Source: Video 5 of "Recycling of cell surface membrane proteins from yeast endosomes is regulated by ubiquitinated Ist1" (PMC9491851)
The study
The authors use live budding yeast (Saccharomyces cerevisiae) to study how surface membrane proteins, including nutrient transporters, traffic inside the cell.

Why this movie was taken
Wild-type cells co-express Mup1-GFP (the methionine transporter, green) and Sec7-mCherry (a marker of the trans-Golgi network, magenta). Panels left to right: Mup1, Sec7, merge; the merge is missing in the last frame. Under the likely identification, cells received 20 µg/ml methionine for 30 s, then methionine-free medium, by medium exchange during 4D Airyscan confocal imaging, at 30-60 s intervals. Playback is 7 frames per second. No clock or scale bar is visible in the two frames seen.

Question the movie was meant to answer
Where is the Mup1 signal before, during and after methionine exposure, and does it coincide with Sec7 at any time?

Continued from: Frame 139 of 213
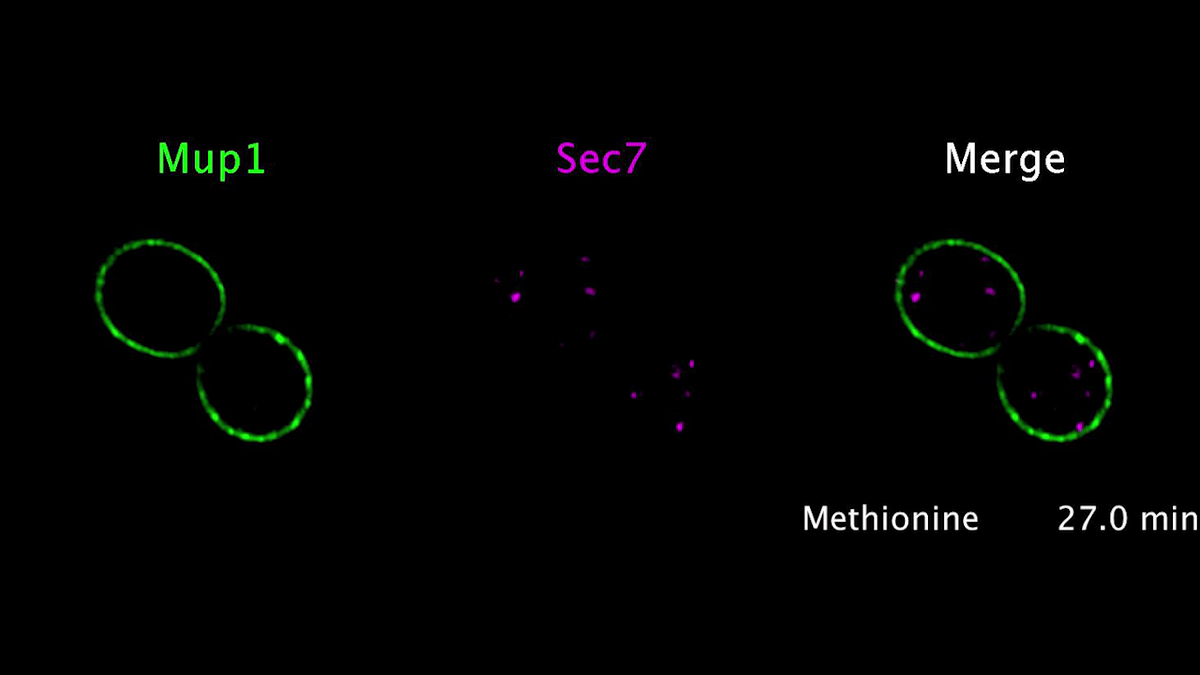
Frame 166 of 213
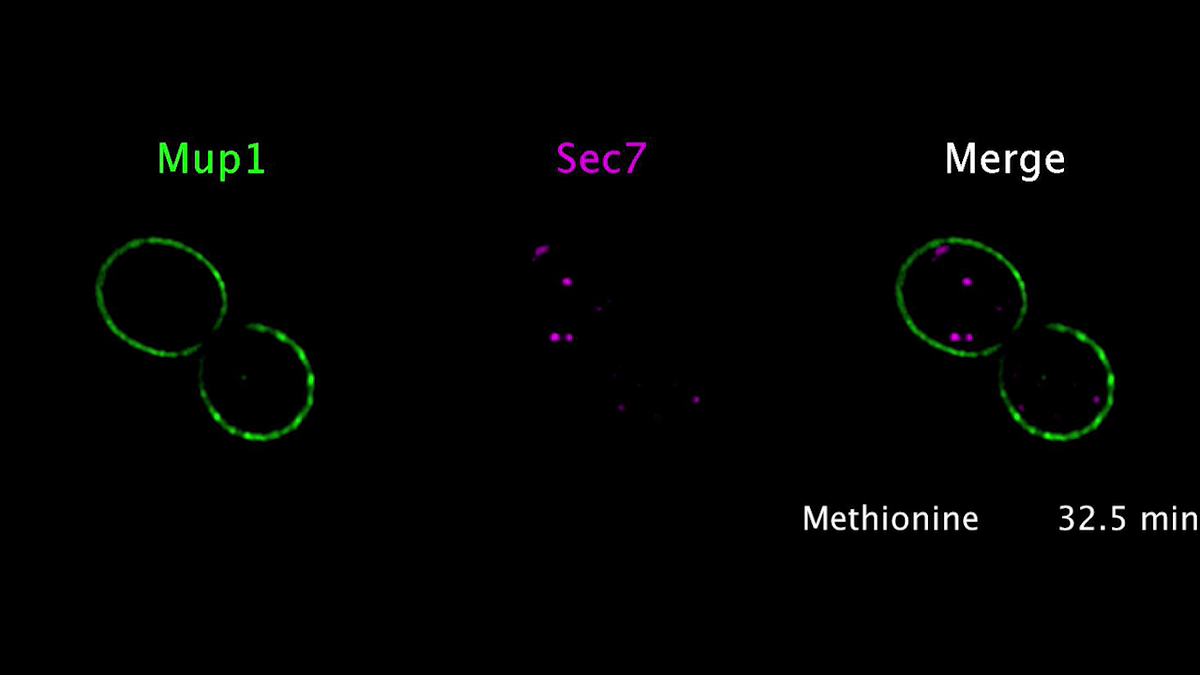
The cells still pass small amounts of Mup1 through scattered internal compartments, without building up a lasting pool. The bud goes from one spot at 27.5 min to none evident at 28.5 min, three at 29.5 min, two at 30.5 min, none at 31.0 min and a single central one at 32.0 min that has faded by 32.5 min. These are probably endosomes moving through the plane; three at once, gone 30 s later, need not mean a new endocytic wave. The mother shows one clear spot, near its neck-side membrane at 31.5 min, so Mup1 traffic recurs there.

The bud at 29.5 min separates the markers particularly well, with all three Mup1 spots clear of two prominent Sec7 structures, one elongated. Mup1 lies close beside Sec7 in the bud at 27.5 min and in the mother at 31.5 min, but without clear overlap. Contact or brief exchange remains possible, especially if organelles moved between channel exposures. At 31.0 min several Sec7 puncta coincide with the rims of both cells, probably by lying against the membrane.

Both rims persist, though at only about half their starting brightness. The companion pulse-chase movie with Vps4 loses rim signal at a roughly similar rate per image, so bleaching probably explains much of this, but removal from the membrane cannot be excluded. Vacuolar GFP is still absent half an hour on, so retention or recycling still fits better than bulk degradation.

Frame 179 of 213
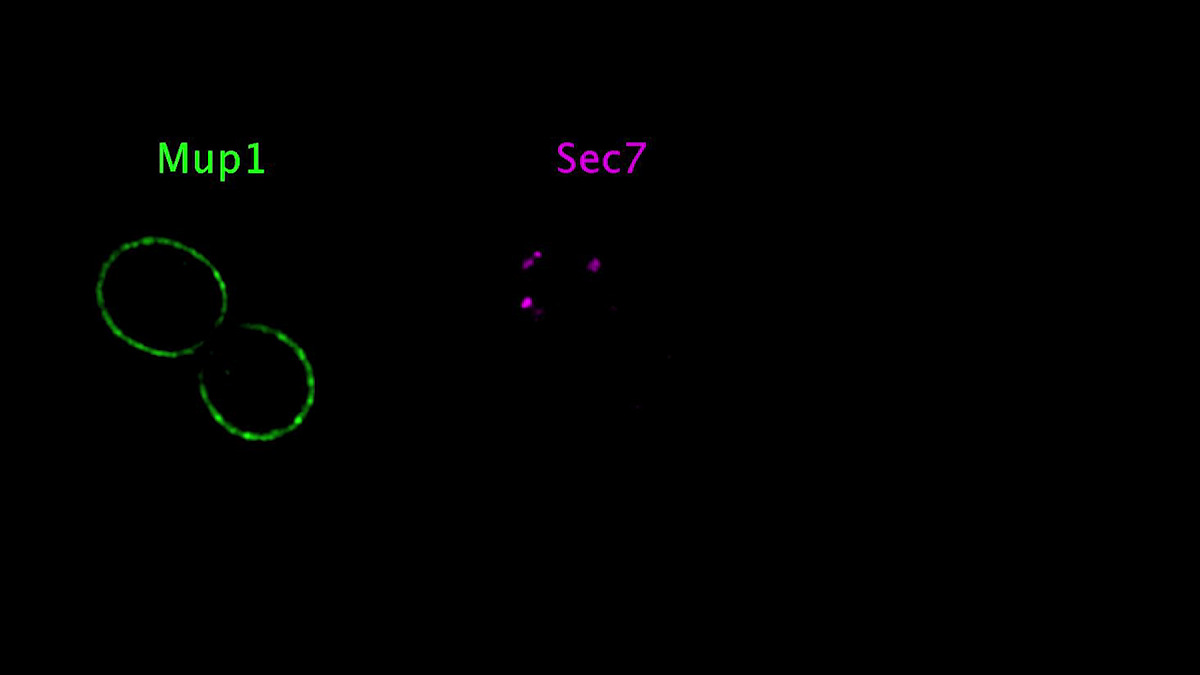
The bud shows the clearest hint so far that a Mup1 compartment can travel back toward the surface. A deep spot at 32.5 and 33.0 min is followed at 33.5 min by one nearer the neck-side cortex, with a fainter streak beside it, and at 34.0 min by a bright one just inside the rim. By 34.5 min it is gone. One endosome moving outward and delivering its cargo would fit recycling, but at 30 s sampling these could be different compartments. The bud's Sec7 almost vanishes at the same time, so organelles leaving the plane could also explain the loss.

Through this sequence Mup1 stays separate from Sec7, whose cisternae lie mainly across the bud at 33.5 and 34.0 min. The mother has almost no internal Mup1, while its Sec7 cisternae string together near the far cortex at 34.5 min.

In the current frame only faint Mup1 specks remain inside, with intact rims and no vacuolar GFP. The methionine label has disappeared along with the clock and merge, so its loss does not show that methionine was removed.

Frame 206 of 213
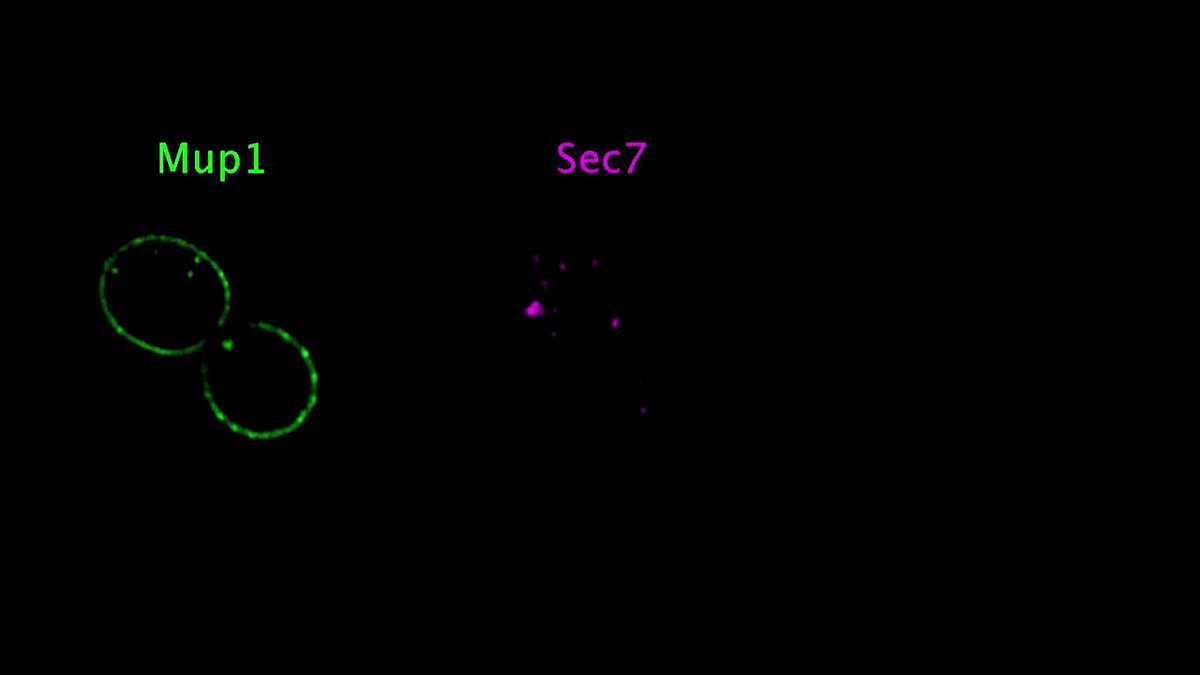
The bud appears to be moving a Mup1 compartment to the neck. A few spots are scattered in the bud early in this stretch, then a single one on the neck side. A close pair next sits near the bud's centre, a bright tailed body lies nearer the neck in the following image, then another close pair nearer still, and then a two-lobed body sits at the neck opening itself. Over these four images, about 1.5 min if the 30 s interval continued, the nearest Mup1 goes from about half a cell diameter away to the opening. One clustered endosome travelling toward the division site would fit, though successive compartments could give the same sequence. In the current frame the body is compact and still there, just on the bud's side, and the rest of the bud is almost clear.

The mother, empty at first, gains a few spots, now about as much internal Mup1 as in the first minutes, two of the brightest near its cortex. A change of plane could contribute.

Several Sec7 cisternae returned to the bud just after nearly vanishing, so organelles readily enter and leave this plane. That weakens my last note's hint of recycling.

Most internal Mup1, including the neck body, remains apart from Sec7. One mother spot beneath the membrane partly overlaps a Sec7 punctum, their centres about one spot-width apart. Both rims persist and no vacuolar GFP appears, so there is still no sign of bulk degradation.

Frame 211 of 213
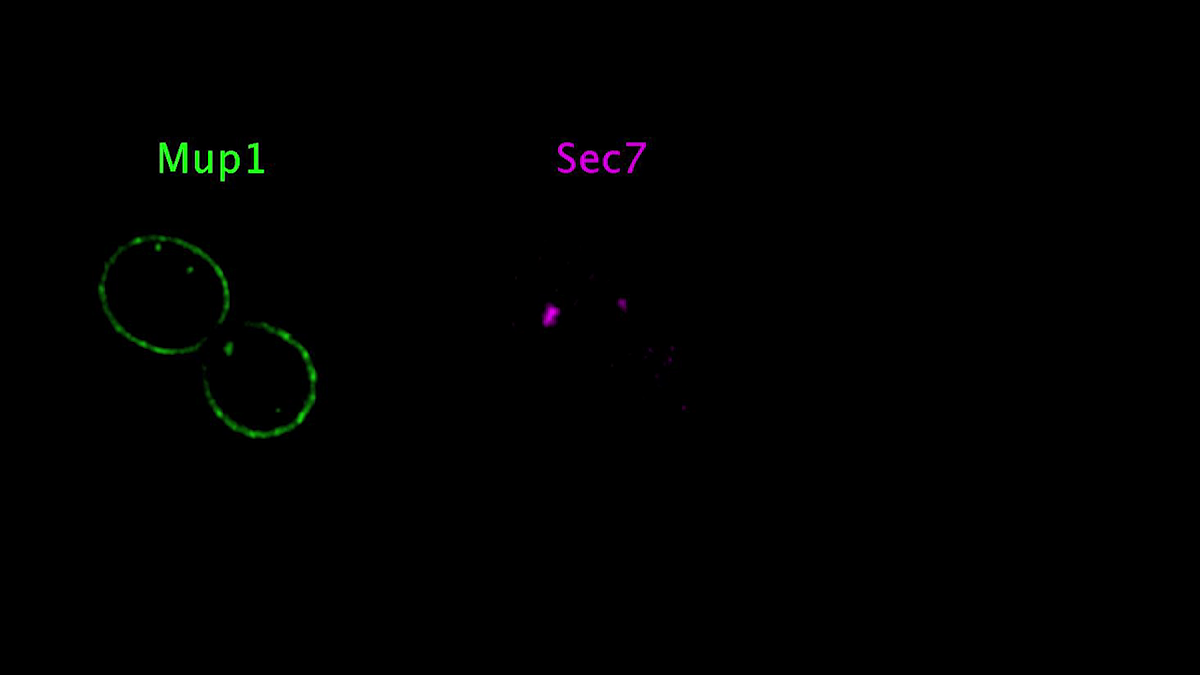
The cells are keeping the Mup1 compartment at the neck, so its arrival there was not a fleeting pass. It stays just on the bud's side of the opening, stretching into a short-tailed shape and then compacting, and has now been there for about 1.5 min if images are still 30 s apart. It has not crossed into the mother, which better fits an endosome tethered or docked there. It could supply cargo to the neck membrane before division, but no fusion is visible.

No Sec7 sits at that position. The mother's internal Mup1 rearranges into a close pair and then two separate spots, apart from its large Sec7 cluster, which briefly resolves into lobes, as grouped cisternae would. A tiny Mup1 speck in the bud lies beside a faint Sec7 punctum without coinciding with it.

Near the movie's end, most Mup1 is still at the surface without visible vacuolar GFP, although the rims have dimmed to less than half their starting brightness and the mother again holds clear internal spots. Internal Mup1 has been sparse and almost always separate from Sec7, which argues against prolonged residence in Sec7-bearing cisternae but not brief passage through them.

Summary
Yeast imports methionine through Mup1, a surface permease. In other work, methionine flux opens an N-terminal site that Art1 recognises, so that Rsp5 ubiquitinates Mup1 (PMC7449699), and endocytosis sends it to the vacuole or back to the surface. Here a mother and large bud held Mup1 mostly at the plasma membrane throughout. Early on (0–1 min) only a few internal spots were present. They became more conspicuous at 3–7 min, yet held only about 2% of the rim's signal at 5.5 min; in the companion short-interval Sec7 movie the internal pool reaches about half the rim's signal within four minutes. Spots then recurred irregularly, for example at 8–9, 11, 12.5, 15.5–16.5, 19–21.5, 23.5–26.5 and 29–30.5 min. They are probably endosomes: in the companion pulse-chase movie some internal Mup1 coincides with Vps4, at about 6 and 30 min. Focal drift also makes organelles come and go. After the clock vanished (past 34.5 min), a Mup1 compartment appeared to move from mid-bud to the neck and stayed there, and the mother regained internal spots. Sec7 cisternae rearranged continually and sometimes clustered. The rims lost more than half their brightness, with bleaching probably a large part, and no vacuolar GFP appeared. Limited uptake or balancing recycling therefore fits better than bulk degradation. Recycling was not directly seen, however, and weak vacuolar GFP could be bleached (PMC7860119) or clipped to black.

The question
The movie answers this partly. Mup1 is mainly at the surface at every stage seen, with sparse internal spots. "Before" is represented by frames 1–3, which precede clock zero. The methionine label is on even then and stays on throughout the companion pulse-chase movie, so it does not time the exposure, and "during" and "after" cannot be separated from the frames. Well inside the cells, none of 104 Mup1 detections coincided with Sec7, where about 7 would be expected by chance, so the two are separate in these images; 29.5 min and the neck in frame 211 show this clearly. Many Sec7 puncta do coincide with the rim (for example 5.0, 6.5, 8.0, 12.5, 25.5 and 31.0 min), where lying against the membrane is enough to explain it. The other possible exceptions are a very faint deep punctum at 25.5 min and a partly overlapping mother spot in frame 206. Prolonged residence in Sec7 cisternae looks unlikely. Passage between images 30 s apart is not excluded, nor is entry into a Sec7-poor part of the trans-Golgi network: in other work endocytosed α-factor enters a Tlg2-marked region and leaves as Sec7 arrives (PMC10361720).

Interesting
1. A Mup1 compartment seems to travel from mid-bud to the neck in about 1.5 min and then lingers just on the bud's side (frames 196–211), and mother spots recur on the neck side. Endosomes could be brought and tethered there to supply membrane before division. Confidence in its persistence is fairly good, in one continuous journey moderate, in its purpose low. Test with endosomal, septin and exocyst markers, using fast volumetric imaging in myosin-V (Myo2) mutants.

2. The rim becomes patchier and uneven: by the end the bud's neck side has lost about 65% of its peak brightness and its distal side about 43%, while the mother's rim has lost about 65% overall (frames 84, 166, 211). Mup1 could be retained in some domains while diffuse transporter is lost. Eisosomes are one candidate, although methionine drives Mup1 out of them in other work (PMC7860119). Confidence is low, since bleaching, focal tilt and early saturation of the rim could contribute. Test with Pil1 co-imaging, pil1Δ cells, whole-cell quantification and untreated controls.

3. Sec7 alternates between scattered puncta and large, sometimes lobed clusters, as in the mother late on (frame 211). Cisternae may group or fuse. I am fairly sure of the clustering, but not of its cause. Test with fast 3D imaging of Sec7 and an early-Golgi marker, with and without methionine.

